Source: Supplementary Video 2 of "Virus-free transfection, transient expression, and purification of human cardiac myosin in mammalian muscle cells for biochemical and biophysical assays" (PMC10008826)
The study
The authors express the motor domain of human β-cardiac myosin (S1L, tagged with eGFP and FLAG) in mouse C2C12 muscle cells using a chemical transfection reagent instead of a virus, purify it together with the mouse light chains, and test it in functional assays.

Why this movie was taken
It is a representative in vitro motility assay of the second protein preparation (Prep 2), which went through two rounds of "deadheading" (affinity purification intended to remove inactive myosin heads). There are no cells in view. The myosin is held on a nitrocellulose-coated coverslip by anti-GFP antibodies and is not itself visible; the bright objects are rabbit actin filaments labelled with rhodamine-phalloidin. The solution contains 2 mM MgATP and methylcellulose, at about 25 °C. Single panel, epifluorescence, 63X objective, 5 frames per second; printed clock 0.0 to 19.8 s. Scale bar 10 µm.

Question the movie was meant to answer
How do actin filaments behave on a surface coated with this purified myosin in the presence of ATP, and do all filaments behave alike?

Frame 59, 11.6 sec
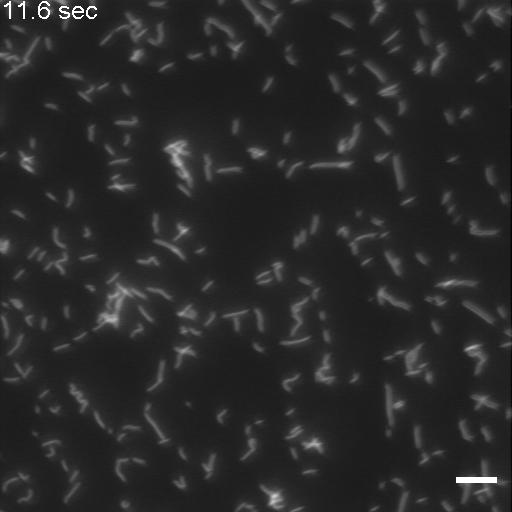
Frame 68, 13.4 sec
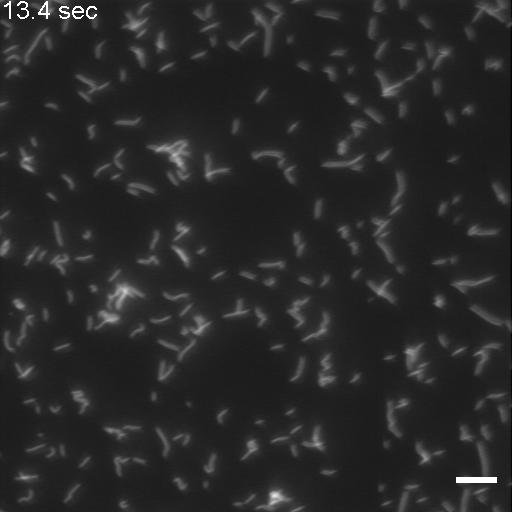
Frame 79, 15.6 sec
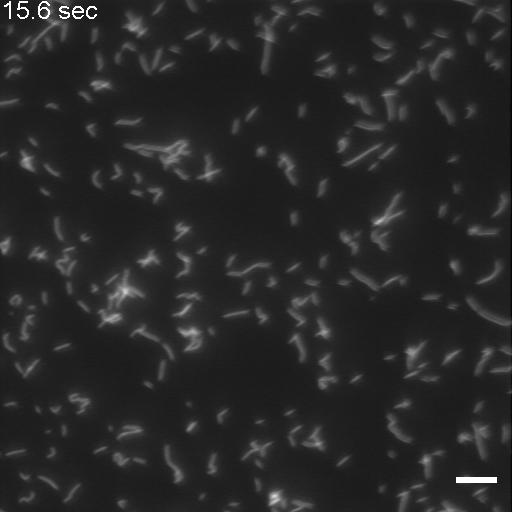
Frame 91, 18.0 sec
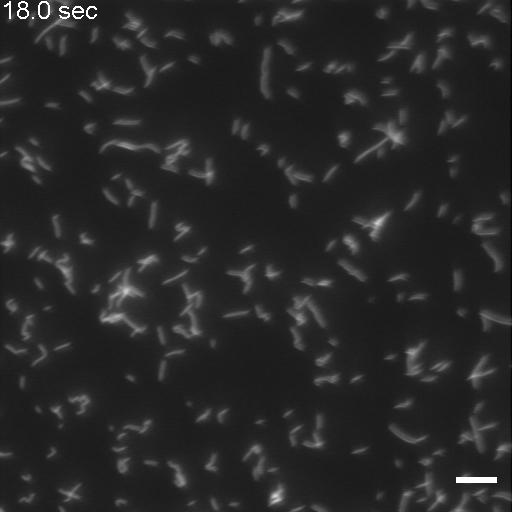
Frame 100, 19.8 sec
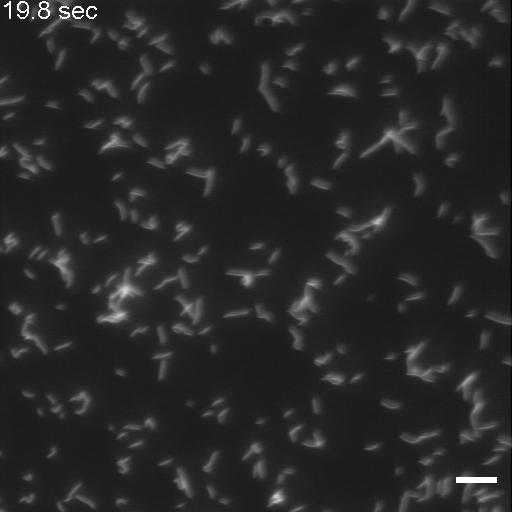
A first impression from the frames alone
A gliding filament buckles into a compact zigzag, then stays frozen in that shape. Seen: the left limb of the opened V travels upward at about 10.6–11.6 s, then bends and folds into a small zigzag by about 14 s. It keeps nearly the same folded shape and place to 19.8 s. The notes list a stationary folded filament here but do not connect it with the runner. Established: phalloidin-actin is stiff and should recoil if only its front were held and pushing stopped; continued pushing should keep changing the shape. Inference: buckling may bring the body onto more surface bonds, so a one-point snag matures into a multi-point arrest.

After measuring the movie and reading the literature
Folded actin filament rests briefly, then reshapes
One gliding actin filament stopped at its front and folded into a zigzag while its rear kept coming; it was still for about two seconds and then slowly changed shape again, so the claimed permanent freeze is not there.

What could not be tested comes first: myosin is invisible, and neither movie changes flow, ATP or motor density. Why the filament stops, and what holds the fold, are therefore inference.

What is seen is one filament. The 'V' it leaves is two filaments lying across each other, which part by frame 56. The left one glides upward at about 2.3 µm/s, near the 1.8 µm/s mean reported. Its front stalls while its rear keeps arriving, and by about 13 s it is a two-kink zigzag. Its fitted length stays at 6.14 ± 0.21 µm, so it is probably a single filament. Unfitted brightness, however, rises by 19–32% during the event, so an unseen second filament is unlikely but not excluded.

The claim that it then stays frozen fails for this filament. It is truly still for about 1.8 s, frames 69–78. After that its one-second shape change is 0.03–0.07 until about frame 90, against mostly 0.011–0.018 for the straight stalled neighbour, and then slows to about 0.02. Correlation with frame 70 falls to 0.75 by frame 90; a stationary bent neighbour keeps 0.94. The lower end swings from left to right and the front edge creeps forward by about 0.7 µm. Focus and drift do not explain this.

The best explanation is a compressive buckle at a front snag, with motors still pushing. The snag may be an inactive head: the authors needed to remove such heads and still found only 69% of filaments moving. The brief rest allows a temporary hold by several bonds, but it does not mature into a lasting arrest here.

Other folded filaments are mixed. Of nine picked by eye in the two movies, four clearly reshape, four are intermediate and one is as still as the controls. I therefore do not claim that folded filaments never freeze, only that this one did not.

The paper plots speed and motile fraction (Fig. 3) and does not describe folding in the passages read; Fig. 2 and the supplement captions concern other matters. The nearest opened work, PMC12056559, describes pinned, motor-buckled filaments and a transient second clamp, and PMC7948409 describes buckling and breakage in this assay. What remains new is one timed example. I score it low.

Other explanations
1. Lasting multi-point arrest (first reader): for, still at frames 69–78, and one other bent filament (a hook) is near-still for about 3 s or more; against, this filament reshapes after frame 74 at 2–5 times the control and moves on. About 5% for this filament; not excluded for others.
2. Temporary multi-point hold that yields: compatible with the main explanation and with the rest; bonds not visible. About 30%, as an addition to the main reading.
3. A second filament overlaps the zigzag: for, 19–32% rise in unfitted brightness; against, fitted length and brightness constant and no arrival seen in the frame-by-frame sheet. About 8%.
4. Severed at kinks, pieces lying end to end: no separation seen; a break below resolution is not excluded. About 5%.
5. Focus, drift or repeated frames: focus change ends near frame 40, drift near zero, no repeated frames. About 2%.
6. Contact with the straight stalled filament: gap 2.4–2.7 µm at frames 57–66. About 2%.

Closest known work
Nearest: PMC12056559 (opened in part). It says surface defects or inactive motors pin gliding filaments, which spiral, swirl or beat, citing Bourdieu 1995, and its simulations find stalled motors acting as a transient second clamp. Same: pinned front, motor-driven buckling, temporary clamp. Differs: simulation; rotation and beating rather than a compact zigzag.
PMC7948409 (opened in part): myosin bends, buckles and severs actin, with fragmentation in motility assays at millimolar ATP, and filaments usually break at sharp turns. Same: mechanism and assay. Differs: HMM and severing.
PMC6494787 (opened): dead-head removal; my search words hit only references.
PMC3545444 and PMC5524339 (openings only): buckling by myosin filaments on membranes; intermittent motion with few non-motile heads.
Left as new: only one timed example in this preparation, with an approximately 1.8 s rest.

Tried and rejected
Contour fits in checks (started outside the crop) and 10 (spurious wiggles) failed and are not used; a check replaced them, with limb assignment ambiguous in frames 80–92. In checks and the first set in 31, the box for the straight control cut off part of the filament, and two Movie 1 control boxes in a check missed their targets. A check repeats the comparison with centred boxes. There, a passing filament contaminates the straight control before about frame 75 and neighbours contaminate the hook after about frame 86 and the small 'c' early on; those values are not used as stillness controls. The 9 bent filaments were picked by eye, not sampled, and some medians include neighbours.

